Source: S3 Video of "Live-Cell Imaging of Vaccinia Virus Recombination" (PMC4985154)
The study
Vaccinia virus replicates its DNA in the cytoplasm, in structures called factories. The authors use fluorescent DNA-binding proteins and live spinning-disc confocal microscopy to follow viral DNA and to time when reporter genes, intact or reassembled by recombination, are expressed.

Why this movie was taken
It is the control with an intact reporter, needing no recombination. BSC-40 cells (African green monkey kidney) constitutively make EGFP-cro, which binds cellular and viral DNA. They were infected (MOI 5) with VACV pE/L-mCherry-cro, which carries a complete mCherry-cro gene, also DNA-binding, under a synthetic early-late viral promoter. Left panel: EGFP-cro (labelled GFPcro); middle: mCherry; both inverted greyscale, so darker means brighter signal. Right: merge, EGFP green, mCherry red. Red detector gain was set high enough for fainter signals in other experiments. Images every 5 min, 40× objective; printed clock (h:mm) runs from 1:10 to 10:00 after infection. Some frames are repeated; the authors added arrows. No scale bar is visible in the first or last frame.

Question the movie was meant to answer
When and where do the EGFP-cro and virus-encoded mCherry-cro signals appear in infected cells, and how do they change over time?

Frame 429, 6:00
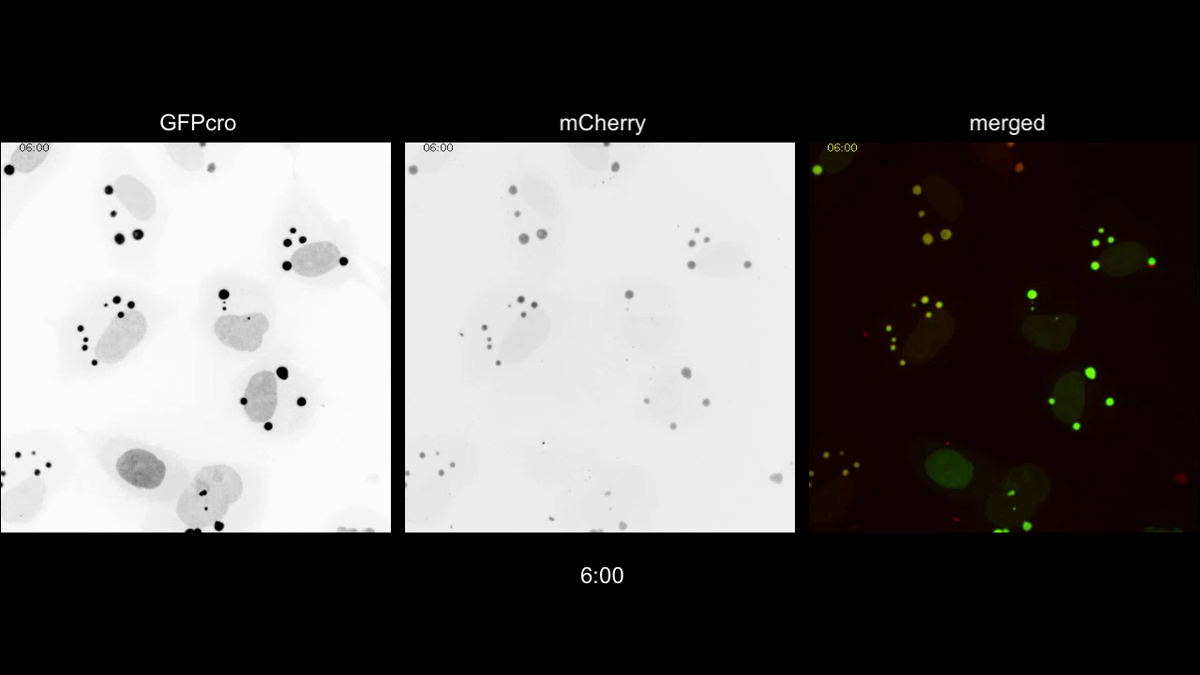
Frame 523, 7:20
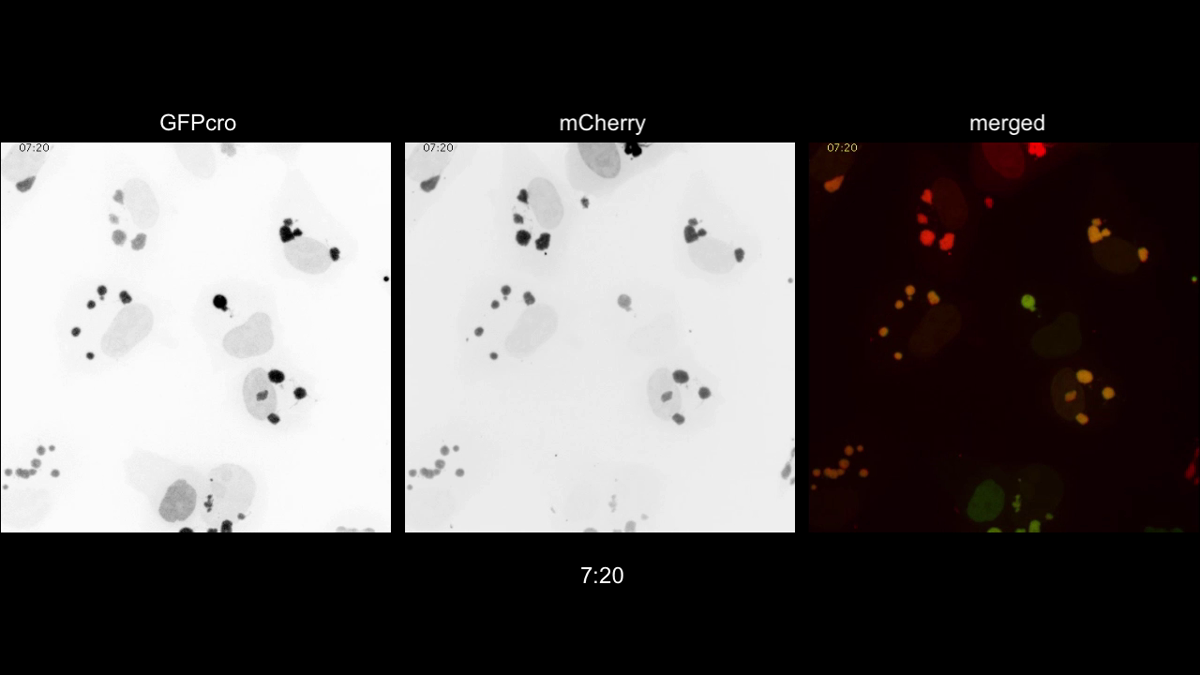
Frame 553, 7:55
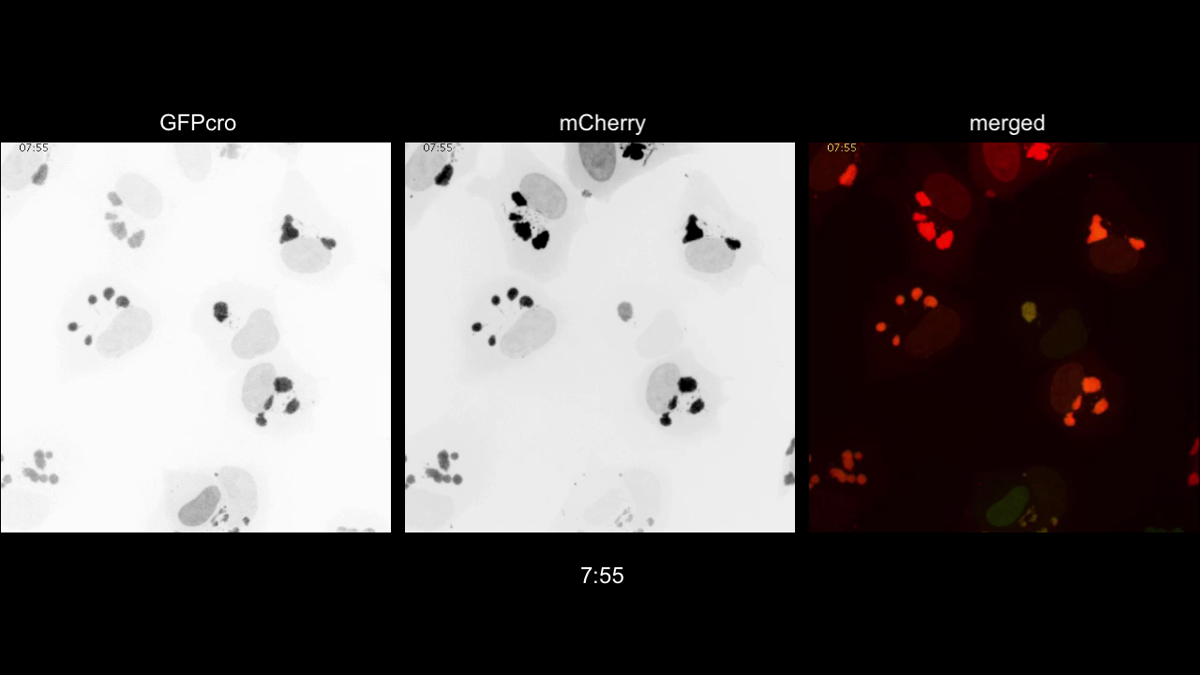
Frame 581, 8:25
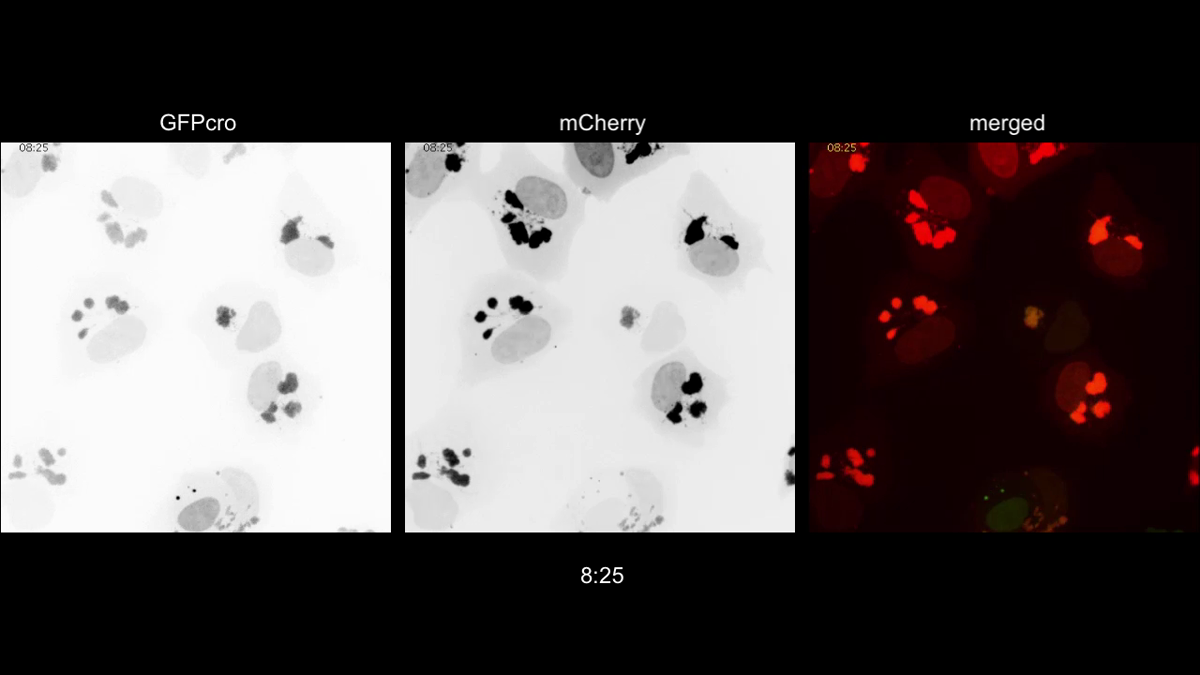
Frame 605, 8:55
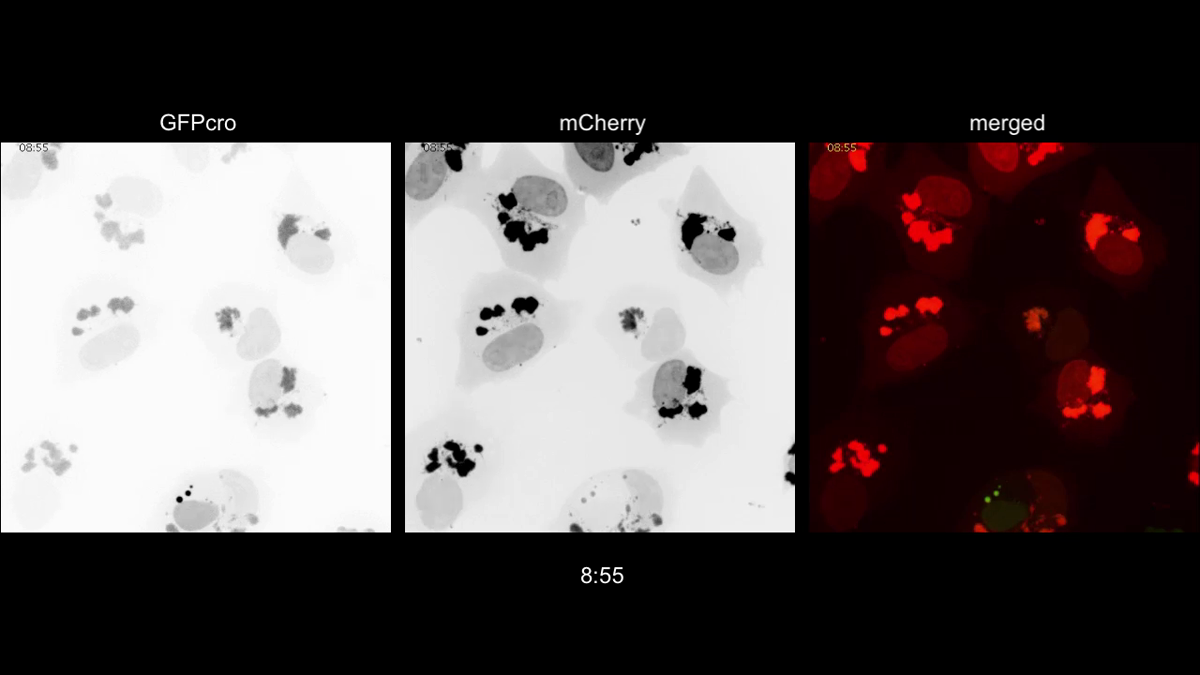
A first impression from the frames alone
EGFP-cro pales on factories while mCherry-cro is still flat, so displacement alone does not explain the loss. Frames: in the upper-left cell the factories keep enlarging but pale in EGFP-cro from about 6:05, before the steep mCherry-cro rise at about 6:35. The lobed cell's factory also pales by 7:55 while its mCherry-cro barely changes. Established: vaccinia shuts off host synthesis, so EGFP-cro should be poorly replaced. Inference: a fixed host pool spreads over growing viral DNA. Packaging, compaction or masking of DNA by viral DNA-binding proteins could also reduce cro access. If dilution dominates, late EGFP-cro brightness is not a measure of DNA amount.

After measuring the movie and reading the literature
Host DNA label thins as virus factories expand
A cell-made fluorescent DNA label fades on vaccinia factories in all 16 regions measured, including 7 of 7 where the virus makes no detectable competing label; in most the label seems to thin out over a larger factory before it is lost, but the apparent start at 6:05 in this movie is a brightness jump across the whole picture.

Tests that would settle the mechanism cannot be run here: no z-stacks, no live DNA measure, clipped displays, and no uninfected bleaching control in S1 or S2. What follows is a single-plane account.

When vaccinia forms factories, host-made EGFP-cro moves from the nucleus onto viral DNA. The first reader saw it pale before virus-made mCherry-cro became abundant and argued that displacement is not the whole story.

The paling is real; its stated start is not. At 6:00-6:05 six of six nuclei dim by 17-19% together, just when the upper-left factories turn grey. With that divided out, those factories lose only 17% before mean mCherry rises, and total mCherry is already rising. The lobed cell is better: its factory loses half its merge-green brightness from 6:05 to 7:35 while mean mCherry stays at about 70.

The other movies settle displacement. In S1 (no promoter) and S2 (truncated, no cro) no mCherry is detectable, yet 7 of 7 regions pale. So do 6 of 6 in S5 and S6, whose viral reporters lack cro. Cells in one field fade hours apart, and an S5 nucleus without factories loses 7% while nearby factories lose 75%.

The first phase often looks like thinning. In the upper-left cell area grows 1.84-fold and brightness falls to 0.56, leaving the total at 0.95. Across regions reaching half-brightness, 11 of 14 retain at least 0.8 of the total. Three do not: S1 right (0.74), S6 bottom (0.61), S2 left (0.54). Clipping at peak biases towards retention. S1 middle loses a third of its total within 40 minutes of its peak, possibly with another field-wide step; S2's whole-field signal more than halves. Protein loss therefore matters too.

Whether the label spreads over more DNA, or the same DNA loosens, is untested. PMC6964908 reports synthesis peaking at 3-4 h and declining while factories become diffuse, which leans towards loosening. The negative claim is supported; the fixed-pool-over-growing-DNA account is only an inference.

The source's Figs 2 and 3 show the late pallor; passages read do not discuss it and say intensity increases. PMC6964908 is the nearest separate paper opened, and does not track EGFP-cro brightness in the passages returned. What remains is a modest measurement and a caution: in these movies late brightness of a host-made cro tag should not be read as DNA amount without a DNA control.

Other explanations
1. Displacement by viral cro as the necessary cause: about 5%. Contradicted by 13 of 13 regions without a viral cro reporter. An extra contribution late in the main movie is not excluded.
2. Bleaching, lamp or focus: explains the 6:00-6:05 step (about 90%) and perhaps the S1 4:09-4:29 drop. Not the whole effect (about 5%): the late nucleus in the main movie is about flat 6:10-7:10 while upper-left factories fall by about 45%; the S5 control nucleus loses 7% while left factories lose 75%; cells in one field fade hours apart (S5 bottom-right after 7:00, S1 right after 5:28). Over the whole sampled S5 run the control nucleus itself goes 100 to 65, so slow bleaching contributes.
3. Loosening of the factory at nearly constant DNA, so the label truly reports lower DNA density: live, about 45%, compatible with thinning. For: PMC6964908 reports EdU incorporation peaking at 3-4 h, then declining. No live DNA measurement here.
4. Limited pool spread over newly made DNA (the reader's idea): live, about 30%. Falling nuclear label fits (normalised upper-left nucleus 20.5 to 12.8, lobed 38.1 to 27.2, 6:05-8:05), but protein loss predicts the same.
5. Protein loss after host shutoff: about 65% as a contributor, supported by falling whole-field signal in S2; synthesis and degradation are not measured.
6. Masking or packaging of DNA: about 35% as a later contributor; untested.

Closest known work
Nearest opened: PMC4985154 (the source; passages and figures). Same cells; paling visible in stills, not discussed in passages read.
PMC6964908 (opened, passages): same EGFP-cro cells; EdU/DAPI in fixed cells shows synthesis peaking at 3-4 h then declining while factories become diffuse. It uses GFP-cro to monitor replication; passages returned do not measure its brightness over time.
PMC9415595 (opened, passages): review of cro-tag imaging; no late loss in passages returned.
PMC7760631 (opened, passages): virus-encoded OR3-Santaka; number and intensity of spots increase with time. Differs in being virus-made.
Left as new: only the per-region measurement that brightness falls as area grows, with total mostly kept to half-brightness (11 of 14), and that it occurs without viral cro. The original EGFP-cro paper (source's ref 25) was not found in the searches and may already mention fading.

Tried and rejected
Onset at 6:05 as biology: rejected, field-wide step. Grey-panel onset times: unreliable because of clipping; merge green used for the lobed cell. Automatic masks before clear factories form catch the nucleus (areas over 500 px), so those rows were ignored. S1 left-side cells leave their regions after about 6:30, so later totals were not used. Frame-difference counts in S1 and S2 were incomplete, so times there are interpolated; S5 also; S6 is in frame order only. A universal conserved total was rejected: 3 of 14 regions lose 26-46% by half-brightness, and totals keep falling later (S2 bottom to 21k, S5 left to 23k).

